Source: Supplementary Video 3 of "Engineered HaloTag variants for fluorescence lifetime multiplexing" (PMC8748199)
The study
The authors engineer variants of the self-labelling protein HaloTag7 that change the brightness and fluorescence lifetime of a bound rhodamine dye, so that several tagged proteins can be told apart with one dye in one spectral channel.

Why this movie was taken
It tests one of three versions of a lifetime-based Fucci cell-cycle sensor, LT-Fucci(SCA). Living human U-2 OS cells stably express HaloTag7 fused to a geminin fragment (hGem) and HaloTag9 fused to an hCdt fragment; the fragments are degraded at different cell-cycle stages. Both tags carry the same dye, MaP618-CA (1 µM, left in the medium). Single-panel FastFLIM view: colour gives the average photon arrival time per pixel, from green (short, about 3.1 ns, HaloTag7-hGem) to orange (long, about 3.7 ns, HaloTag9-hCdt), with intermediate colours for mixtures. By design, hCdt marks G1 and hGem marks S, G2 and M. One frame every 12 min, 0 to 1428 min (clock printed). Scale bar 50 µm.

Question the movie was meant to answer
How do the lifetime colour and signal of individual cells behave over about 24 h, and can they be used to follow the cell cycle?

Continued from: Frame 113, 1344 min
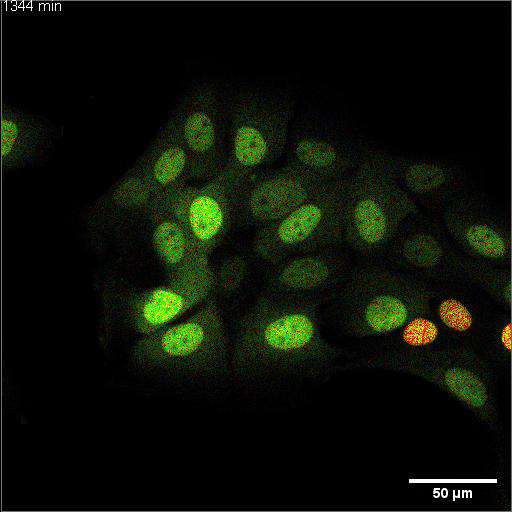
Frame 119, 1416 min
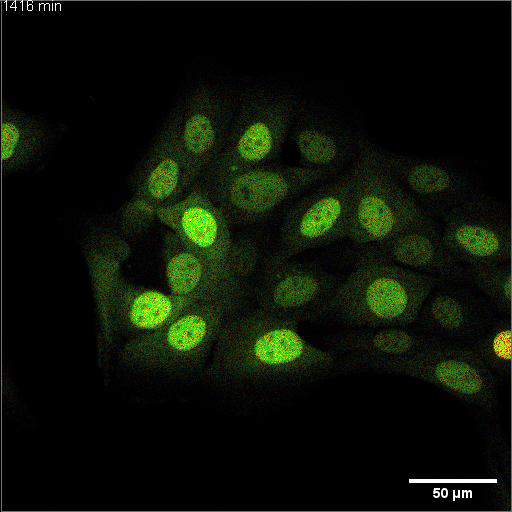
Both daughters of the latest division clear hCdt and probably enter S phase, completing a run from mitosis through G1 that the sensor reports in one family. The upper nucleus is visibly dimmer by 1356 min while still long-lifetime, and faint and shorter-lifetime by about 1368-1380 min. Its sister stays bright until 1380 min, then repeats the sequence by 1416 min. Dimming before the lifetime shift fits rapid hCdt destruction exposing a small hGem pool, rather than new hGem masking hCdt. The sisters start about 36 min apart, roughly four to five hours after division, so their G1 is only modestly longer than the third division's, less different than I suggested at 1344 min.

The remaining field-edge G1 nucleus shifts to mixed lifetime by 1404-1416 min but stays bright, probably because it holds more hGem. The island's other cells remain short-lifetime, with no division. The lower-left cell spreads a broad protrusion outward and draws in its trailing cytoplasm, which again supports crawling rather than mitotic entry.

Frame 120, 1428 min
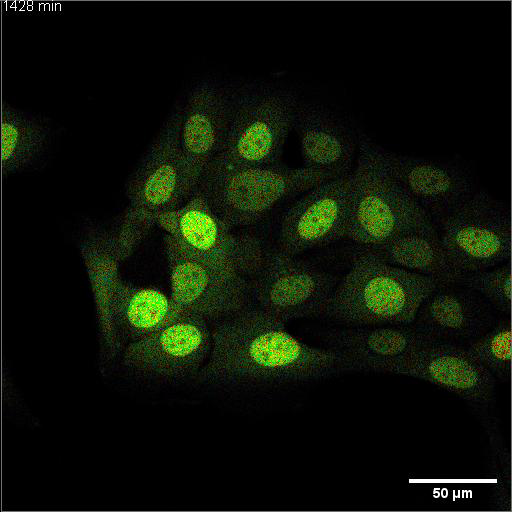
The last long-lifetime cell, at the field's edge, goes on clearing hCdt and is probably entering S phase. Within 12 minutes its nucleus dims and shifts shorter, though it is partly cut off by the field edge. I said at 1416 min that more hGem probably kept it bright; an early stage of hCdt loss now fits better. The other cells keep short-lifetime hGem and intact nuclei, and the small rounding and turning of the bright nuclei at the island's lower left is ordinary crawling, not mitosis.

Over 24 hours, cells repeatedly followed the designed order: hCdt build-up, hCdt loss leaving a dim short-lifetime nucleus, brighter hGem, then hGem destruction at division. The sensor can therefore follow the cycle, best when lifetime and intensity are read together over time. Dim newborn and newly switched nuclei remain ambiguous in single frames, and S-phase timing remains inferred without a replication marker.

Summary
LT-Fucci(SCA) reports the alternation of two ubiquitin-ligase activities. In other work, APC/C-Cdh1 destroys geminin fragments from late mitosis through G1, and SCF-Skp2 and CUL4-Ddb1 destroy Cdt1 around and during S phase (PMC13705591). Here one dye labels both fragments, so lifetime shows which dominates.

At 0 min the cells were asynchronous: seven strongly labelled nuclei were rich in hCdt (G1), while others held hGem (S/G2). From about 300 min to about 924 min, the strong G1 nuclei lost hCdt one after another, most becoming dimmer and short-lifetime, and many later brightened as hGem built up. Tracked hGem cells rounded and divided at about 408-432, 516 and 1080-1104 min, losing hGem within minutes to tens of minutes. Two more entered mitosis at the field edge around 828-852 min, after at least 14 hours with hGem, and four newborn nuclei emerged there. Newborn nuclei regained long-lifetime hCdt, then most lost it three to five hours after division. By 1428 min nearly every cell was short-lifetime, with one edge nucleus still mixed.

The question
The movie answers this clearly for individual transitions, but only partly for the whole cycle. Lifetime shifts from long through mixed to short as hCdt is cleared (central cell, 288-396 min). hGem fills the cell at mitosis and is destroyed at division (384-420 and 480-540 min). The latest family is followed from mitosis through hCdt build-up to its loss (1068-1416 min). Intensity is needed too: it separates hCdt loss from hGem gain, and newborn or newly switched nuclei are dim. It is a weaker guide in two cases: the brightest nuclei saturate the display, and dim nuclei of both reporter states brightened together in the first hours, probably from continued dye labelling or focus. No cell was tracked from one division to the next, and S phase is inferred because no replication marker is present.

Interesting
G1 differs in length. Newborn cells lost hCdt after about three to five hours, whereas strong G1 cells present at the start kept it for at least five to twelve or more. Recovery from plating or labelling, inherited CDK2 activity or the over-sampling of long G1 phases could explain this. I am fairly confident in the difference, not the cause; PCNA imaging over several generations would test it.

Some strong G1 cells already had short-lifetime cytoplasm (0 and 552 min), and two of these later exposed large hGem pools. APC/C-Cdh1 may switch off before hCdt is cleared, or cytoplasmic hGem may escape it. Confidence is low to moderate because background could contribute; a separate APC/C reporter with PCNA, plus an unlabelled-cell control, would tell.

Two dim long-lifetime nuclei held a nearly steady signal for about 15 and 19 hours, then each lost most of it within about half an hour, with neighbours unchanged and no visible hGem. Endogenous Cdt1 is low and geminin undetectable in quiescent MCF10A cells (PMC5608403), so a long quiescent-like G1 could look like this, and the sudden loss could be late S entry in low expressors. Focus loss or cell damage remain possible. Confidence is low; a CDK2 sensor with z-stacks, then p27 and Ki-67 staining, would distinguish them.

